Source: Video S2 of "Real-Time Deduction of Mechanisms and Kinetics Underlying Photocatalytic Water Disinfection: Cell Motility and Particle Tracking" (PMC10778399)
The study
The authors expose E. coli to UV-A light in the presence of titanium dioxide (TiO2) nanowires, a photocatalyst that produces reactive oxygen species when illuminated. They use microscopy and particle tracking to follow swimming, compare it with colony counts, and examine how cells and nanowires interact.

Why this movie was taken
It is the post-treatment half of a pair, filmed after 1 h of UV-A exposure; its partner was filmed before exposure. Wild-type E. coli (strain AW405, normally motile by flagella) are suspended in purified deionized water in a culture dish whose bottom is coated with air-dried TiO2 nanowires, at room temperature. Single panel, phase microscopy with a 10× objective and a CCD camera. There is no fluorescent label: grey levels are phase contrast only, and both cells and nanowires are in view and can look alike. The nanowires are micron-scale in length. 150 frames; the frame interval is not stated and no clock is printed. Scale bar 10 µm.

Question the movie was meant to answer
How do the bacteria move, if at all, after 1 h of UV-A with the nanowires, and how do they behave around the nanowires?

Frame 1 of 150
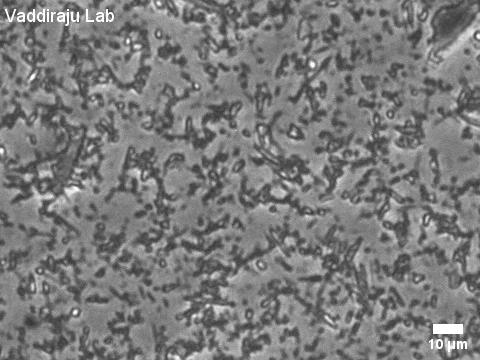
The system is wild-type E. coli in water above a mat of TiO2 nanowires. Each cell normally swims with several flagella bundled behind it, turned by rotary motors that protons drive as they flow inward across the inner membrane. Counterclockwise rotation gives runs and switching to clockwise gives tumbles, so swimming reports an energized, intact envelope. Deionized water offers no food, leaving the cells to power this from internal reserves. Illuminated TiO2 makes reactive oxygen species; in other work these attack membrane lipids and proteins. Whether a cell must touch the oxide is debated: E. coli kept behind a permeable membrane were still killed by a related TiO2 catalyst [PMC4861983]. UV-A alone can also injure cells. The movie asks whether motors still turn after an hour of this, and whether cells roam freely or stay with the wires.

Here, short bodies about 2 µm long, the size of E. coli, lie singly or crowded into branching clusters among longer, straight needles that are probably nanowires or wire bundles, with open water between. Many short pieces could be either cell or wire, so contact suggests attachment without proving it. Cell-like outlines persist, so the treatment has not visibly dissolved the population, but shape says little about viability. A single frame cannot separate swimming, Brownian jiggling and adhesion; displacement in later frames must do that.

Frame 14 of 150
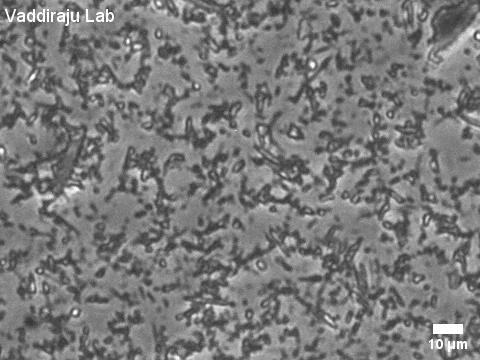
The cells have lost directed swimming but not all movement. No cell-sized body makes a run, yet a minority jiggle, drift by a micrometre or so and turn, as unpowered particles do when water molecules buffet them. Most bodies, in clusters and in the gaps alike, keep their place. In the partner film made before exposure, swimmers cross the gaps at about 0.3 µm per frame, so a run over these 13 frames would have carried a cell some 4 µm in a steady direction.

The clearest mover is a slender rod beside a cluster near two round bodies. It stood steeply at the start and has since leaned over by some 10 to 15 degrees while staying close by, which fits a cell or short wire that is loose or held at one end. Beside the thick needle bundle, a small body among the faint rods has also shifted and now looks longer, probably by tilting through focus. Healthy flagella would give runs, or rapid spinning if a single filament were stuck, and neither is seen. The moving bodies could include loose wires, so not every one need be a bacterium.

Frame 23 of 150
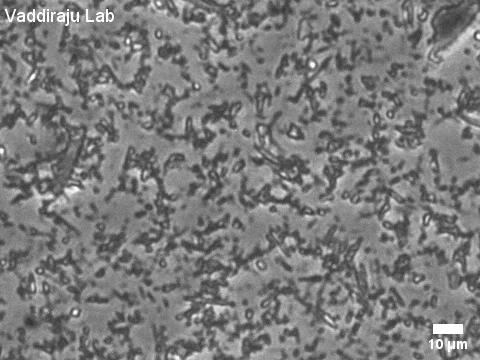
The loose bodies continue to diffuse without swimming. The rod beside the cluster keeps leaning over, now lying well down from its first steep angle, and other small bodies shift by a fraction of a micrometre to about a micrometre with no common direction. A shared drift of the water would carry neighbours together, and flagellar thrust would carry a cell along its own axis; neither pattern appears.

Two kinds of body can therefore be told apart. Most hold both place and angle and are probably stuck to nanowires or the dish, where attachment could hide working motors. The minority that wander are more informative, because they have room to move: if they are cells, their lack of runs points to weak or stopped propulsion rather than to capture alone. A cell held at one point could also rock like this, and some of the movers may be short wires. The small body among the faint rods beside the thick needle bundle still varies in shape, so it too is probably moving slightly through focus.

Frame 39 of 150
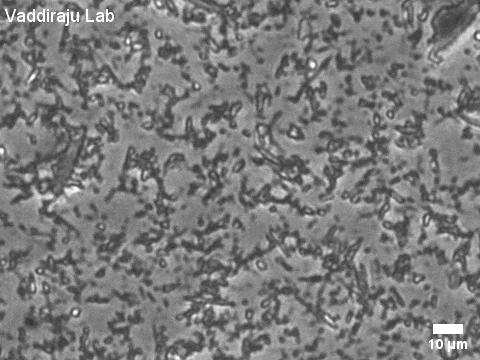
The cells still show passive movement only. The rod beside the cluster has swung down to nearly level, reaching toward its round neighbour, while another rod at the edge of the field first faded and then sharpened at a new tilt, as a rod tipping in and out of the focal plane would. Several small bodies elsewhere moved by about a micrometre, and most of the rest stayed put.

These turns help to judge the motors. In other work, E. coli tethered by a single flagellum spins its whole body several times a second when the motor works. The rods here turn only part of a circle, slowly and not at a steady rate, which fits rotational diffusion, or rocking about one attached end, better than a driven motor. Cells lying flat against wire or dish cannot give this evidence, because side-on attachment would stop spinning even with energized motors. Dark bodies do not visibly fade into pale ghosts apart from those that seem to leave focus and return, so there is no sign of widespread lysis, although a membrane can leak without losing cell shape.

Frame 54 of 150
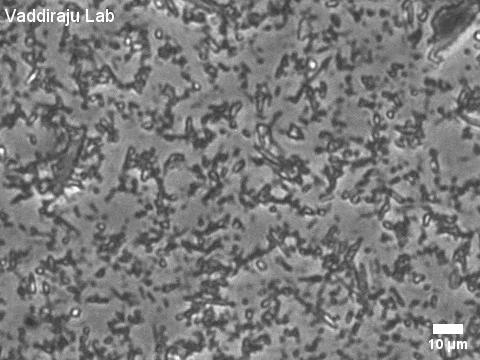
The cells remain without propulsion, and their small wanderings carry on. The rod beside the cluster now lies almost level and close to its round neighbour, so the two are hard to tell apart. The rod at the edge of the field has tilted back toward level, reversing its earlier turn; reversal is what thermal rocking gives, and a tethered motor would be expected to turn much further. In an open gap, two small round bodies side by side shift slightly and change contrast, probably as they rise and fall through focus. No cell visibly regains a run during this stretch.

What holds the majority is less obvious. In deionized water few ions screen surface charge, so negatively charged E. coli should be repelled over long distances by a negatively charged dish. TiO2 is often only weakly charged near neutral pH, which may let cells approach the wires; surface polymers, fimbriae or flagella could then bridge the gap, and the wire mesh could trap them. Which contact acts here cannot be resolved, nor when it formed.

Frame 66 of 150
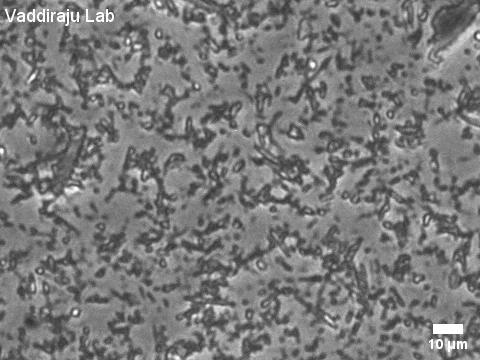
The population still holds no swimmer. The loose bodies wander by small amounts, the rod beside the cluster stays nearly level, and below the thick needle bundle a blurred body darkens in an open gap, probably by settling into focus. Near crossed wires at the edge of the largest dark object, a small body pressed against them begins to bulge outward, as a weakly held cell or fragment might. Single bodies in the gaps include both fixed and moving ones, so crowding in the wire mesh is not the whole explanation for stillness; the fixed ones are probably stuck to the dish or to wires too fine to see.

A resistant minority might have been expected. With another membrane injury, a chemical that lets protons leak in, E. coli cells respond unequally, and motility divides into two groups [PMC8406135]. Here no swimming group shows near the bottom, though swimmers higher in the water could be missed. Lost motility is also not proof of death: a cell with a collapsed proton gradient or broken flagella may recover and divide, which only growth tests such as colony counts can show.

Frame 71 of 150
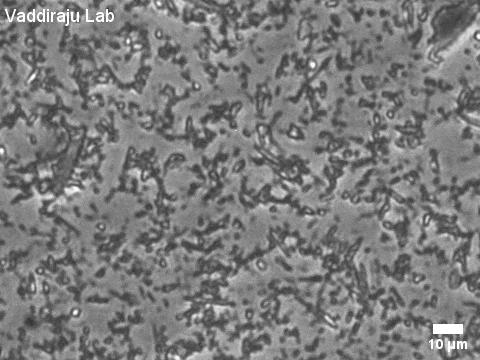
The cells make no runs in these few frames, and little else changes: the loose bodies move only slightly, because a diffusing particle covers less ground in a short stretch than in a long one. Consecutive frames show no body stepping away and returning, so brief excursions are not hiding between the frames compared. The rod beside the cluster still lies nearly level, and the body at the crossed wires remains in contact with them.

If the motors have stopped, a leaky inner membrane is a plausible cause. In other work, motor speed falls in proportion to the driving ion gradient, and motors have been used to sense light damage to the membrane; whether the torque-generating stator units also detach when the gradient collapses is disputed [PMC8076557]. Reactive oxygen species could instead damage the flagellar filaments, leaving a motor turning without useful thrust. Loose cells would diffuse alike in either case, so this view shows lost propulsion but cannot locate the injury.

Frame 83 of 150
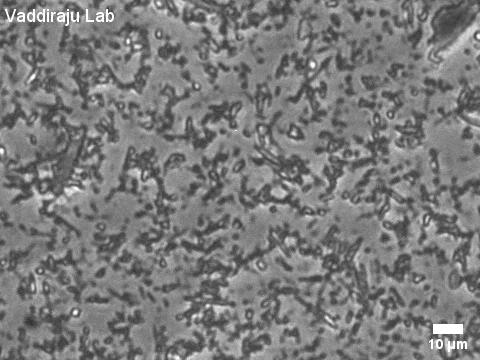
The cells still do not swim, but one loosely held body is starting to leave its contact. The small body that had bulged from the crossed wires has now worked outward and is separating from them. It moves slowly, about its own width over these frames, with no burst of speed, so thermal motion is more likely than flagellar thrust. The rod beside the cluster has begun to tilt again, its near end rising so that it now slopes the opposite way from its first position. Attachment to the bed is therefore not permanent for every body.

The lack of recovery bears on when the injury happened. TiO2 absorbs mainly ultraviolet light, so if the microscope lamp supplies only visible light, the nanowires probably make few new radicals during filming. Most would have formed in the preceding hour, although longer-lived hydrogen peroxide could linger. Rebuilding a leaky membrane or broken flagella takes energy and new protein, which cells in deionized water can draw only from reserves, so quick recovery would be unlikely. The movie cannot test this, because repair might take far longer than the recording.

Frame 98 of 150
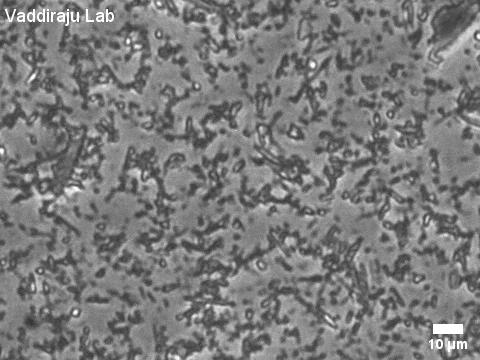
The loose bodies keep diffusing with no run. The small body that left the crossed wires now sits clear of them in open water, roughly 2 to 3 µm away, and lingers there; a healthy swimmer released from a surface would be expected to move off. The rod beside the cluster now slopes well past level, about 100 degrees round from its first angle, without having completed a turn. In another gap, one of the two small round bodies has almost faded while its partner remains dark, most simply because it left the focal plane.

The many fixed dark bodies keep their outlines and contrast, which says something about the envelope, provided they are cells. Deionized water is a harsh osmotic setting: water tends to enter the solute-rich cytoplasm, and the peptidoglycan wall bears the resulting pressure. A cell whose wall failed would probably burst and turn pale, and I see no widespread fading. The damage is therefore more likely to lie in the membranes or flagella than in wholesale wall rupture. Intact walls do not show life, however, and cells that burst during the exposure would already be too faint to count.

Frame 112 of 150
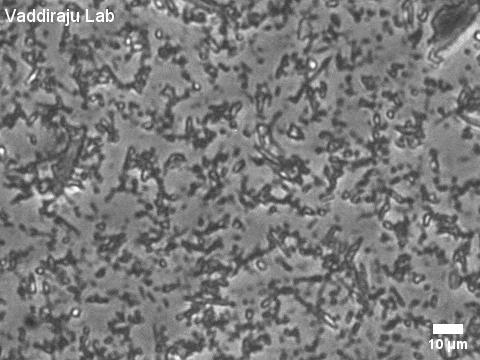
The bacteria show no run, and loose bodies go on wandering near where they began. The small body freed from the crossed wires has moved sideways by about a micrometre and stays in the open water below them. The rod beside the cluster looks shorter, as a rod does when it tips out of the focal plane, and a small body becomes visible in the gap between two needles. Beside the thick needle bundle, the faint bodies again blur into a broader shape; the change builds over many frames while the bundle stays fixed, so it is slight movement through focus and not flicker.

The same recording thus shows movement where hold is weak and stillness where it is firm, which makes the stillness of the majority good evidence of attachment. For any cells among them, contact could have raised their exposure, because hydroxyl radicals react close to where they form. Yet contact may not be required: a related TiO2 catalyst killed E. coli across a permeable membrane [PMC4861983]. The movie shows neither the radicals nor when the cells attached.

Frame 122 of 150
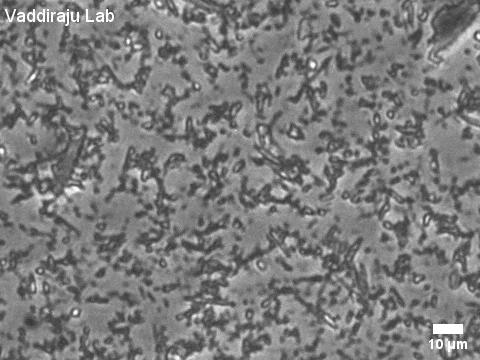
The cells still lack directed motion. The loose rod beside the cluster stays foreshortened and blurred, probably tipped upward, and the small body freed earlier now hovers just below the crossed wires. Next to the tip of a faint needle lower in the field, a small body lies close enough to make the needle look longer. Other movers shift by about a micrometre, while most bodies keep their place.

Firm holding therefore explains the majority but not the whole view. The loose bodies can travel, and none of those that are cells uses that freedom to swim, so loss of propulsion is the better reading for them. Damage and adhesion could also reinforce each other, since cells near the bottom would lose the thrust that helps them leave a surface; that sequence is a guess. The partner film shows, in a different field, many fixed bodies already present before UV-A alongside swimmers. Lasting attachment is thus not by itself a mark of the treatment, whereas the absence of swimmers is. A UV-A-only control would be needed to separate the light's own injury from that of the nanowires.

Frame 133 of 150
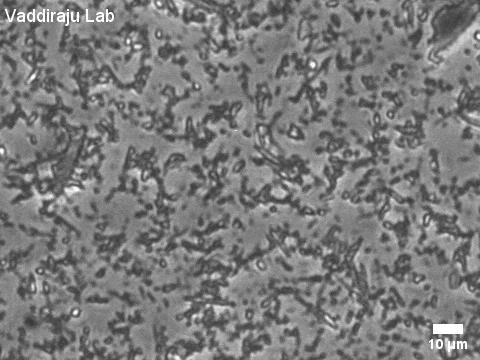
The bacteria still make no runs, and the loose bodies show how passive movement can undo itself. The small body freed from the crossed wires has drifted back up to touch or nearly touch them, with no sign of being driven there. The rod beside the cluster lengthens again as it returns toward the focal plane, still sloping the same way. Elsewhere a few small bodies shift by up to about a micrometre, and most stay fixed.

Stillness does not depend on visible contact with a wire, because some bodies alone in the gaps are as fixed as those pressed against needles, and loss of swimming does not either, because the loose ones away from wires do not run. If only cells held against the oxide had been hurt, free ones might be expected to keep some motility. Those that are cells could have touched TiO2 earlier, been hurt by longer-lived hydrogen peroxide or diffusing radicals, or been injured by UV-A itself. Isolated bodies that are short wires would also explain it. So the pattern supports widespread loss of swimming near the bottom, but not a contact-only mechanism of damage.

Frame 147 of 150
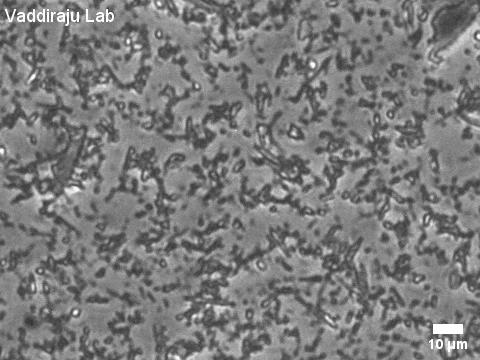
The bacteria stay without swimming almost to the end. The body that had left the crossed wires rests close against them again, the rod at the edge of the field has tilted once more, and a small round body darkens in a gap, probably by settling into focus. The body near the faint needle's tip has parted from it slightly, so the needle looks shorter: the earlier length came from a wandering neighbour and not from growth of the needle.

The size of these movements fits unpowered diffusion. A round particle 1 µm across has a calculated diffusion coefficient of about 0.3 µm²/s in warm water [PMC9069135]. If the partner film used the same frame interval and its cells swam at about 20 µm/s, the 150 frames would span only about two seconds, during which a free cell would wander roughly 1 to 2 µm. The loosest bodies here move about that far. Most tracked bodies stay within about 0.2 µm, too little for free cells over such a time, so they are probably stuck. Motor failure from oxidative damage is plausible for the loose cells but cannot be judged for the stuck ones.

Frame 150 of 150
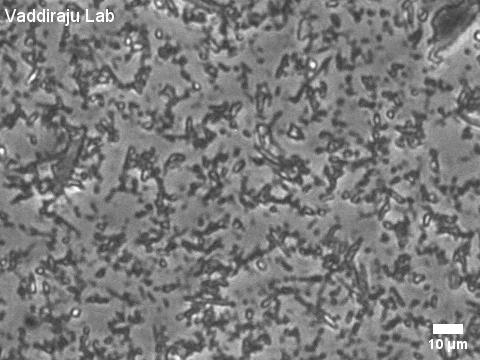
The bacteria end the recording without a swimmer. Across these last frames the loose bodies hardly move, as expected for diffusion over so short a stretch, and the body beside the crossed wires still lies against them.

The absence of passing swimmers carries real weight. In other work, swimming E. coli are drawn hydrodynamically toward solid surfaces and circle there [PMC4438609], and a 10× objective keeps several micrometres in focus. In the partner film, dozens of cells swim through a comparable view during the same number of frames, some for more than 20 µm. Here none does. A large motile population near the bottom is therefore very unlikely, though a few swimmers deeper in the dish cannot be excluded. Capture alone does not account for this, because a minority of bodies remain loose enough to drift and turn yet never run; if those include cells, their propulsion has failed. For the stuck majority, lost propulsion and adhesion cannot be separated.

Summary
E. coli swims when protons flowing across its inner membrane turn flagellar motors. Illuminated TiO2 makes reactive oxygen species that, in other work, damage membranes and proteins, so loss of swimming can report a failing envelope. Here the cells lie among nanowires in deionized water after 1 h of UV-A.

From frame 1 to 150 no cell-sized body makes a run. Most hold their place to within about 0.2 µm, but a minority drift by a micrometre or so, turn, or pass in and out of focus. A slender rod swings through about 100 degrees between frames 1 and 98 without completing a turn. A small body leaves crossed wires near frame 83, lingers 2 to 3 µm away and is back against them by frame 147. These slow, wandering changes fit Brownian motion. Dark bodies show no widespread bursting.

Swimming had therefore already stopped when filming began, and none recovered. The system holds a stuck majority and a loose, unpowered minority. Membrane or flagellar injury is the likely cause, but this is inference.

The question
After 1 h of UV-A with nanowires, the cells in view move passively or not at all. The partner film, made before exposure in another field, shows dozens of swimmers travelling about 0.3 µm per frame, some for more than 20 µm; the same search finds none here. The authors likewise describe simple Brownian motion after treatment.

Around the nanowires, most bodies stay in lasting contact or close by, while a few rock, shift, leave and return. Many fixed bodies were also present before exposure, so attachment is not by itself a result of the treatment; the missing swimmers are. Loose bodies that do not run argue that capture alone is not the explanation, provided some of them are cells.

The movie does not show where the injury lies, whether UV-A alone would suffice, when cells attached, or whether they are dead. Cells and short wires remain hard to tell apart, and the elapsed time is unstated.

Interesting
The loose rod (frames 1 to 150) turned far more than its neighbours, mostly one way, then wavered. Thermal turning about a weak hold is my first choice; a feebly turning motor is possible. Confidence in the turn is high, in its cause moderate, and it merges with a round neighbour for part of the time. Labelled cells at higher magnification, compared with cells whose proton gradient has been collapsed, would test it.

More cell-sized dark spots lie in this view than in the partner's (roughly 940 against 760 per frame). Cells that stop swimming may settle onto the bed, or the two fields may simply differ in wires. Confidence is low. The same field filmed through the exposure, with a membrane dye, would tell.

A faint needle below the centre looks longer around frame 122 than at frame 1. A small neighbouring body that wandered against its tip explains this, since the two part again near frame 147. Confidence is moderate.

Some bodies are rounded, with bright centres and dark rims, and stay so. They could be cells attached end-on, cells with altered contents, or wire ends; confidence is low. Focus stacks with membrane and DNA dyes would separate these.

